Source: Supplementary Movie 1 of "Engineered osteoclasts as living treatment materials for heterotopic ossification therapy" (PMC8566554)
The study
The authors coat osteoclasts (large, multinucleated bone-resorbing cells) with tetracycline, a compound that binds calcium minerals, and test how coated and uncoated cells interact with ectopic calcified tissue. The osteoclasts are grown from mouse bone marrow monocyte-macrophage precursors with M-CSF and RANKL.

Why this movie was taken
It belongs to the atomic force microscopy (AFM) tests of contact between cells and calcified tissue. It shows the uncoated (naive osteoclast, no tetracycline) group; a companion movie shows the coated group. Cells were seeded on cover glass, incubated for 24 h and placed in culture medium under the AFM. A particle of calcified tissue powder was attached to a tipless cantilever, whose movement was controlled by scripts. The view is a single transmitted-light panel that appears to be filmed from a monitor, with no fluorescent marker; the dark bar entering from the left is most likely the cantilever. Time interval and scale are not given for the movie.

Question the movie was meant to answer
How does an uncoated osteoclast behave relative to the calcified-tissue probe when the probe contacts it and is moved?

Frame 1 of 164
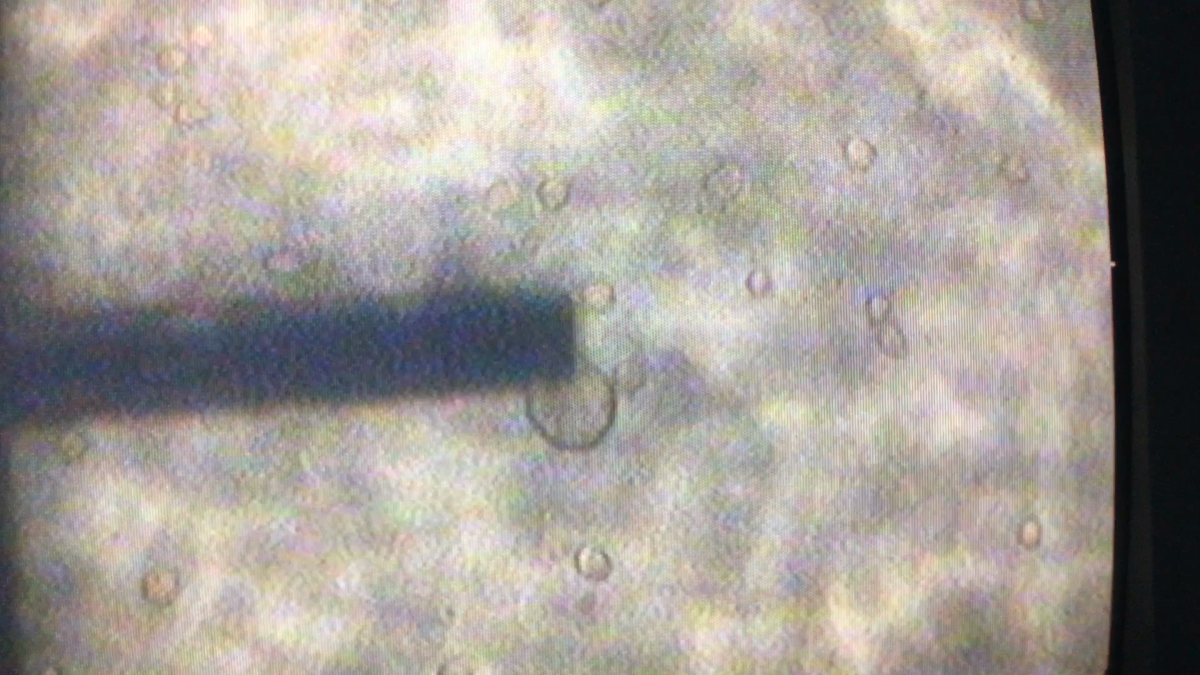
An osteoclast normally recognises bone through its own adhesion machinery: αvβ3 integrin binds matrix proteins such as osteopontin, and actin-rich podosomes assemble into a sealing zone, beneath which the cell secretes acid and cathepsin K to dissolve mineral and matrix. That attachment takes time to build and depends on the right ligands. Tetracycline would add a direct chemical grip by chelating calcium in the mineral, but the cells here lack it, so this movie tests how well the bare osteoclast surface holds a calcified particle when the probe is pressed on and moved.

The large, smooth, rounded body partly covered by the free end of the cantilever is probably the target osteoclast. It is several times wider than the small round cells scattered around it, as expected if it formed by fusion of precursors, though no nuclei can be resolved to confirm this. The small cells are probably unfused monocyte-macrophage precursors. The large cell's nearly circular visible outline, with no obvious spread lamella, suggests weak spreading on the glass. The particle itself cannot be distinguished, presumably hidden under the cantilever. The cell's visible edge shows no clear indentation or stretching, but overlap in this view cannot tell us whether cell and particle are already touching.

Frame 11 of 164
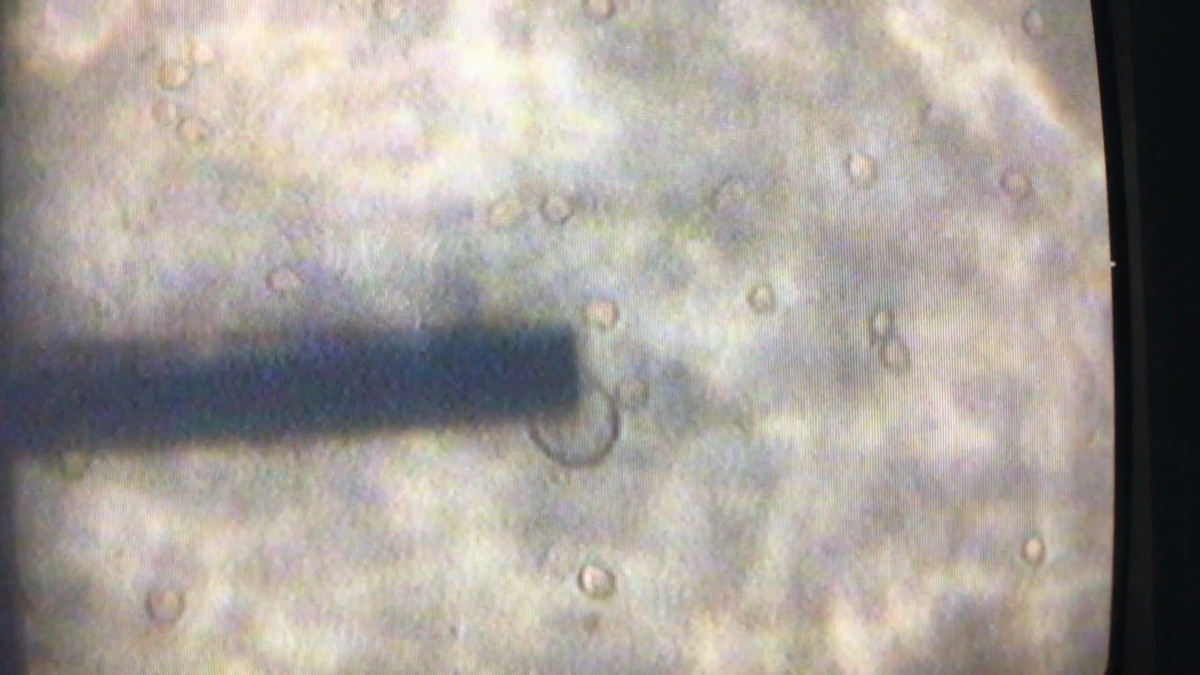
The osteoclast stays where it is while the probe moves relative to it, so nothing here shows the bare cell surface being gripped or dragged by the calcified particle. The cantilever rests relative to the cells for most of the interval. In the last two frames it shifts across its own long axis, over the large cell, by about a fifth of the cell's width. The large cell keeps its place among the small cells around it, because the drift of all the cells together is a movement of the view rather than migration.

Its exposed edge remains smoothly curved, with no tether, tail or dent toward the probe. Two explanations fit: the particle may not yet be touching the cell, or it may be touching with a bond too weak to overcome the cell's hold on the glass. If there is contact, and if the movie runs in real time, it is probably too brief for integrin-based podosomes to have been organised against the particle. The unchanged outline also gives no sign of active spreading or engulfment.

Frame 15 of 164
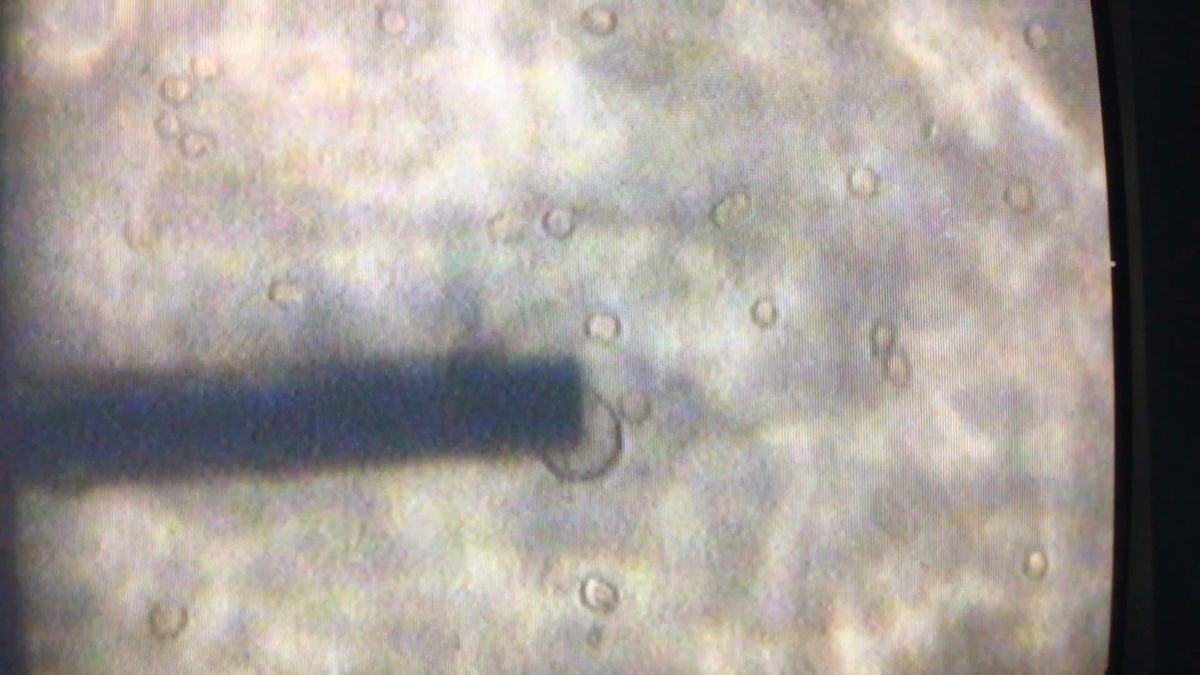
The osteoclast again holds its position while the probe slides across it, so its attachment to the glass outweighs any sideways pull from the calcified particle. The cantilever advances steadily over roughly a further fifth of the cell's width. The osteoclast moves only with the shared drift of the field, keeping its spacing from the small cell at its flank.

The exposed edge stays smoothly arched, with no bulge ahead of the probe or tail behind it. A firmly bonded particle should shear the cortex, the actin layer under the membrane, or tug the whole cell along. The lack of either fits a particle still held above the cell, or one touching so lightly that it slips over the bare membrane and its sugar coat. This sliding looks more like positioning over the cell than a pull-off test, so it does not yet measure adhesion. The shrinking visible arc reflects greater cover by the cantilever, not cell contraction.

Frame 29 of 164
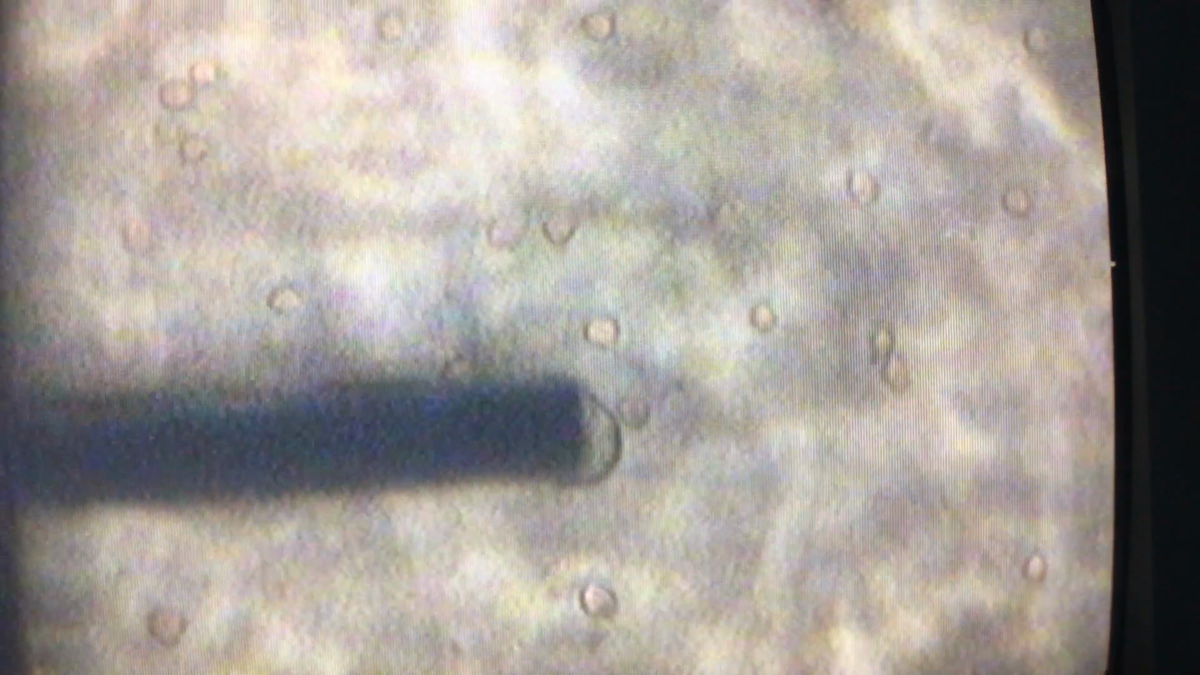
The osteoclast stays anchored while the probe moves sideways over it, and again it is neither carried along nor stretched. The cantilever continues across its own long axis in the first few frames, then rests over the cell for most of the interval and only starts to move again in the last frame, gaining roughly a fifth of the cell's width in all. Its end now lies almost centrally over the osteoclast, leaving only the far edge exposed. That edge keeps its smooth arc and its distance from the small neighbouring cell, so the cortex shows no visible sideways strain.

The move from off-centre to nearly centred supports the idea that the operator is still aligning the particle before a contact test. The cell's stillness therefore says little yet about its affinity for mineral; a particle held clear of the membrane would explain it most simply, though light, slipping contact remains possible. Fainter or cup-shaped outlines in some small cells probably reflect a focus change, not cell damage.

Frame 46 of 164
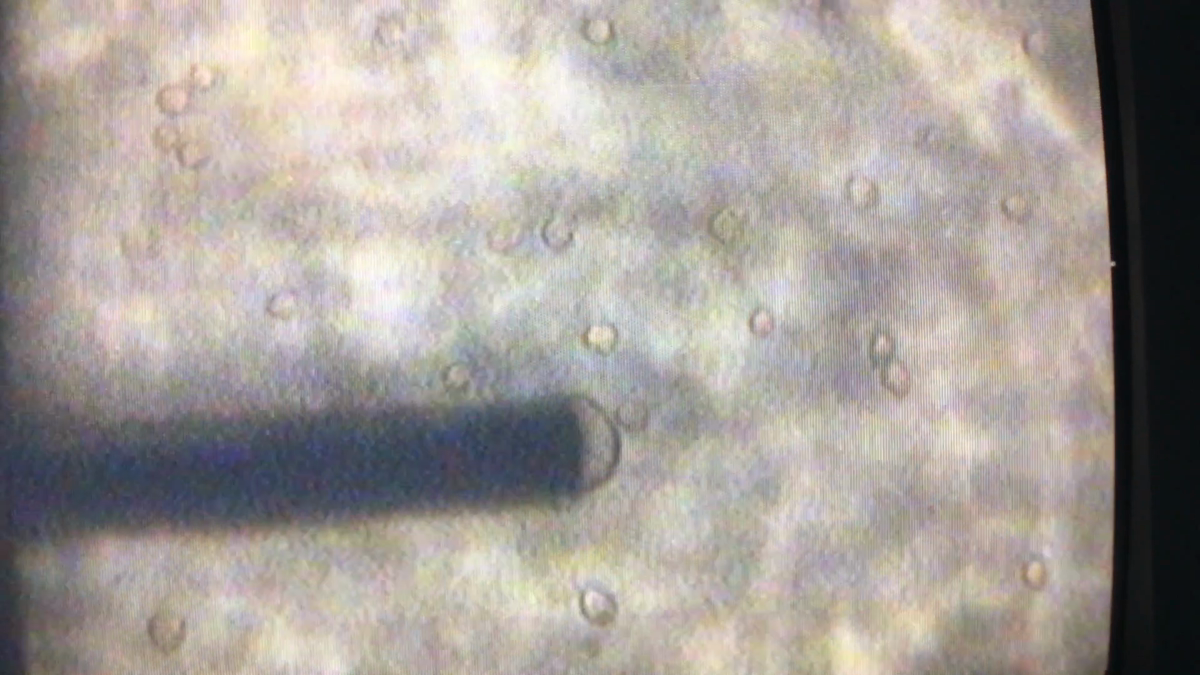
The osteoclast keeps its hold on the glass as the probe comes to rest over its centre and then slides on, so the bare cell surface still shows no sign of being gripped by mineral. At the start of the interval the cantilever finishes its step onto the cell's centre line. It then rests there for about a dozen frames, while cell and cantilever share only the field's drift. In the last few frames it moves on across its own long axis by roughly a sixth of the cell's width, past the centre, while the osteoclast stays beside its small neighbour.

The exposed edge is a smooth, nearly even arc throughout, with no drawn-out membrane or lag on the trailing side, so any shear reaching the cortex is too small to see. The centred rest could have been a moment to lower the particle, but vertical movement does not show in this view. If contact was made, the cell let the probe move off without following it. A particle kept clear of the membrane would look the same. The sharper outlines of the osteoclast and some small cells probably reflect focus, rather than a stiffening or rounding response.

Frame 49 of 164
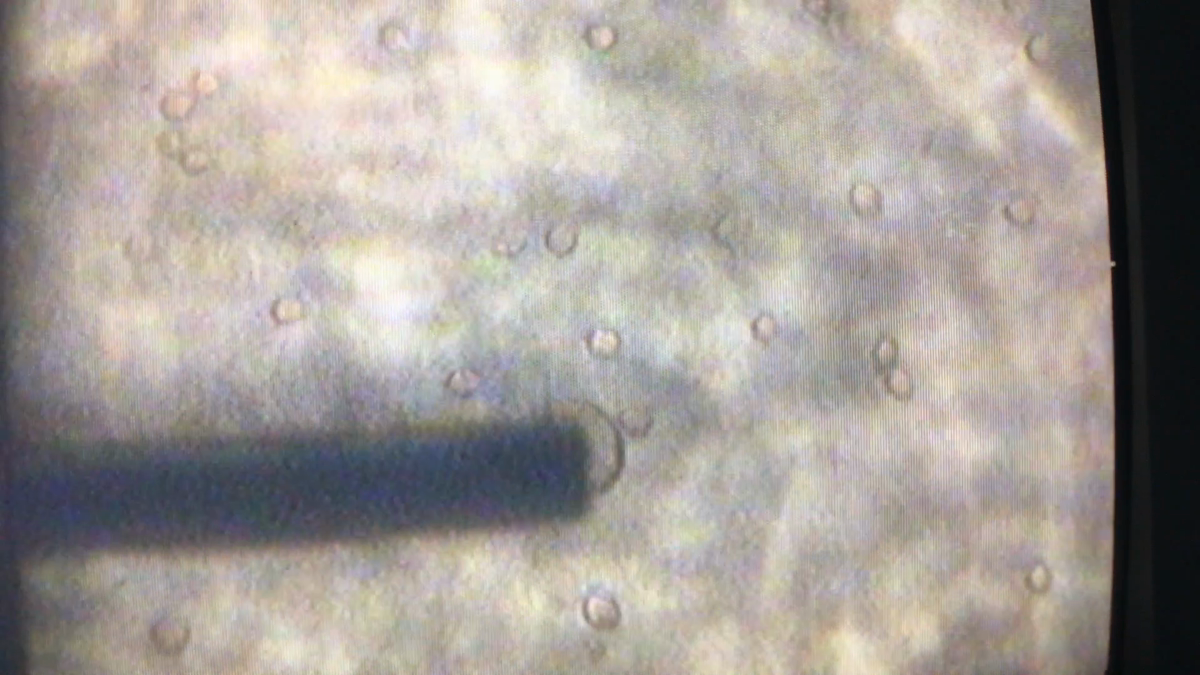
The osteoclast stays put as the probe slides gradually across it by roughly another sixth of the cell's width, so its hold on the glass still exceeds any sideways pull from the mineral. Cell and small neighbour share only the slight drift of the field and keep the same spacing, while the cantilever moves further than they do. Its midline is now about a third of the cell's width past the cell's centre and uncovers more of the shoulder beside that neighbour.

The newly exposed shoulder continues the same smooth arc, with no dent, wrinkle or membrane strand leading back to the probe. If the particle is touching, it has left no visible lasting deformation and no bond strong enough to pull the cell along.

Continuing off centre counts against simple centring of the cantilever, although the operator may be aligning a particle that sits off its axis. A particle clear of the membrane remains the simplest explanation, so weak adhesion is not yet demonstrated.

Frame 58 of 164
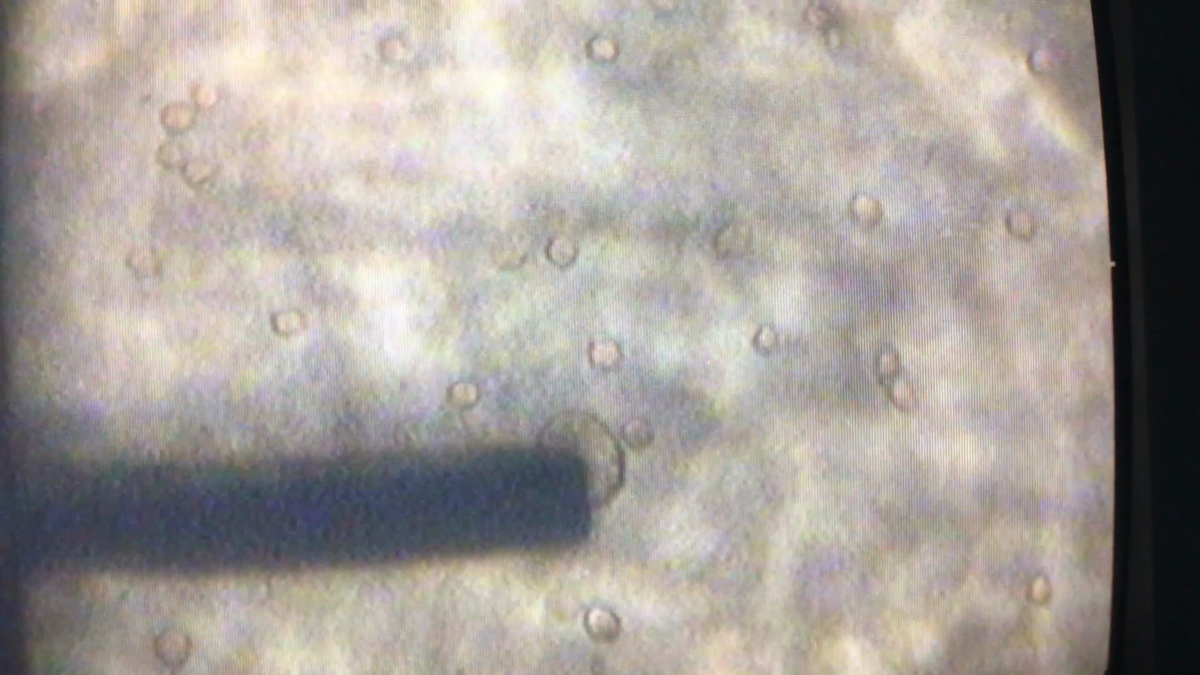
The osteoclast keeps its hold on the glass as the probe slides further off its centre, so the bare membrane still shows no grip on the mineral strong enough to drag the cell. For most of the interval, cell and cantilever share the field's drift. Only in the last few frames does the cantilever move across its own long axis, by roughly a seventh of the cell's width, while the osteoclast keeps its spacing from the small neighbour.

This uncovers the osteoclast's crown as well as its flank. The outline forms a broad, continuous arc, about three times as wide as the small cells, which supports a large, rounded, poorly spread cell. No dent, drawn-out cortex or membrane strand marks where the probe has passed.

This second step away from the centre makes simple centring less likely; the operator is probably placing an off-axis particle or moving away from this cell. Without visible contact, neither non-adhesion nor weak, slipping adhesion can be inferred.

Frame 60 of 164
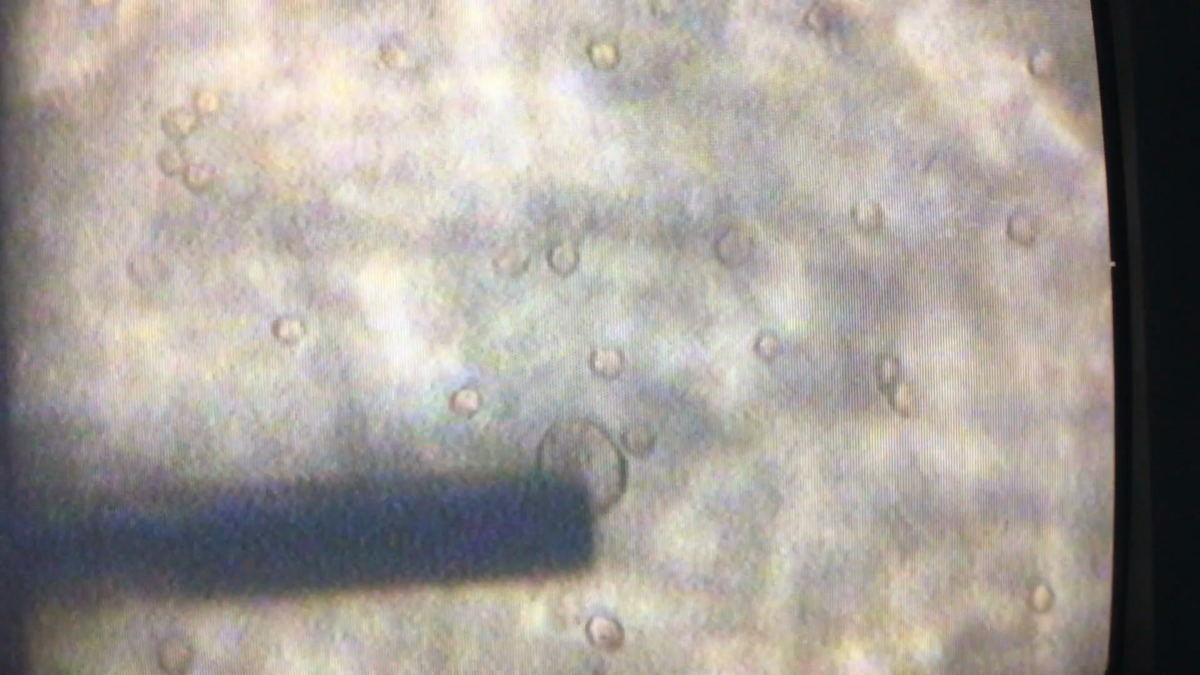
The osteoclast stays fixed to the glass while the probe withdraws further across it, so the bare membrane again shows no bond to mineral strong enough to carry the cell along. The cantilever moves sideways by about a quarter of the cell's width: first while the osteoclast and its small neighbours barely move, then further still on top of a shared shift of the field, which is not probe pull.

More than half of the osteoclast is now clear. Both flanks and the crown join in one thin, unbroken curve with no strand, tail or torn edge toward the cantilever, so no lasting damage or cortical stretch is visible. Faint texture inside could be nuclei or vacuoles, but neither can be resolved.

This continued movement in the same direction makes withdrawal from the cell, or alignment of an off-axis particle, more likely than centring. Contact is still not visible, so easy separation cannot yet be read as weak adhesion.

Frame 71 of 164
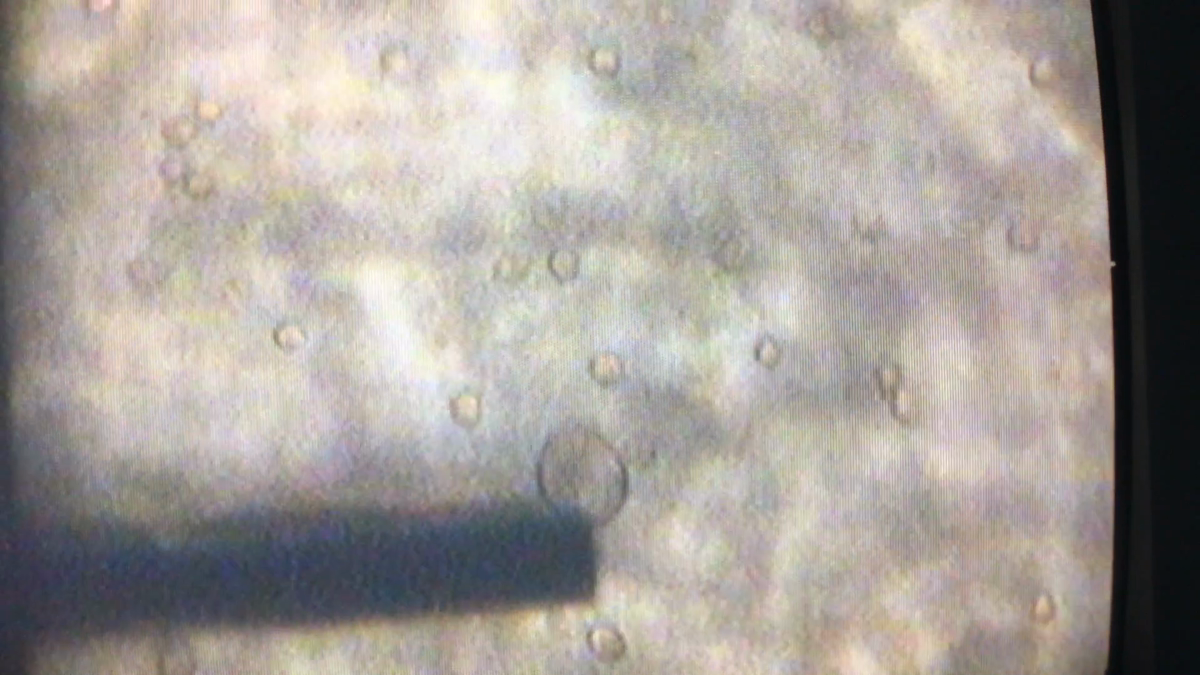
The osteoclast gives up no membrane and shifts no ground as the probe draws further off it, so this separation again shows no mineral bond strong enough to pull the cell. Relative to the cells, the cantilever moves sideways by about a quarter of the osteoclast's width early on. The spacing then holds while the whole field wanders, and only in the last frame does the probe begin to move again.

Most of the osteoclast is now uncovered: a nearly complete, slightly oval outline about three times as wide as the small cells. It is not drawn out toward the probe and has no tether, so cortical tension probably keeps it rounded, unless it recovered from earlier strain unseen. The smooth, thin rim and lack of a lamella support poor spreading, but a swollen or damaged cell could look similar. The adjacent small cell fades mainly in the last frame, as the whole field lurches, so motion blur explains it better than cell loss.

The continued movement in one direction favours withdrawal or off-axis alignment; true contact remains unproven.

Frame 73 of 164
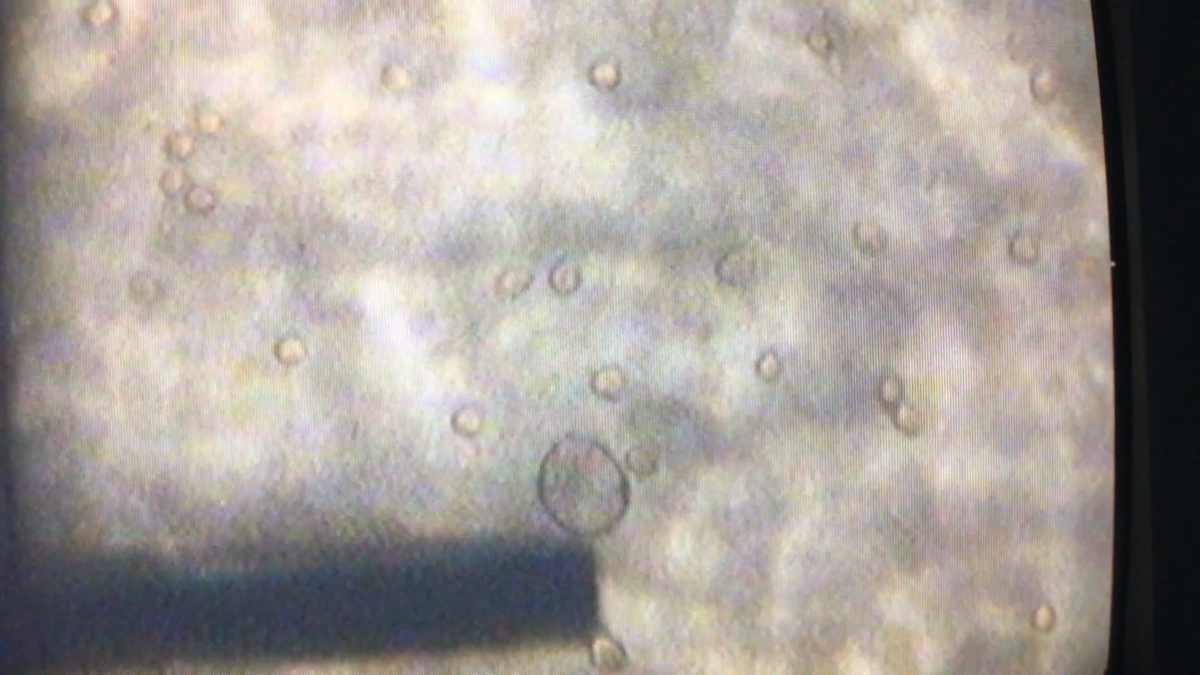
The osteoclast stays on the glass as the probe clears it almost completely, so its bare membrane again shows no bond to the mineral able to drag or tether it. Cells and probe first drift together; then the cells hold nearly still while the cantilever moves away, gaining roughly a quarter of the osteoclast's width in all.

The osteoclast's whole outline can now be traced as a closed, slightly oval rim reaching the cantilever's soft edge, with no visible strand or tear. It is a little longer roughly along the withdrawal direction, by about a fifth, but it was already so earlier and does not lengthen as the probe leaves, so this is probably its resting shape rather than stretch. The adjacent small cell is clear again in its old place once the field steadies, so it was blurred by the movement rather than lost.

The probe end now begins to cover a small cell on the far side. Withdrawal or repositioning therefore looks likelier than aligning an off-axis particle, though contact with the osteoclast is still unproven.

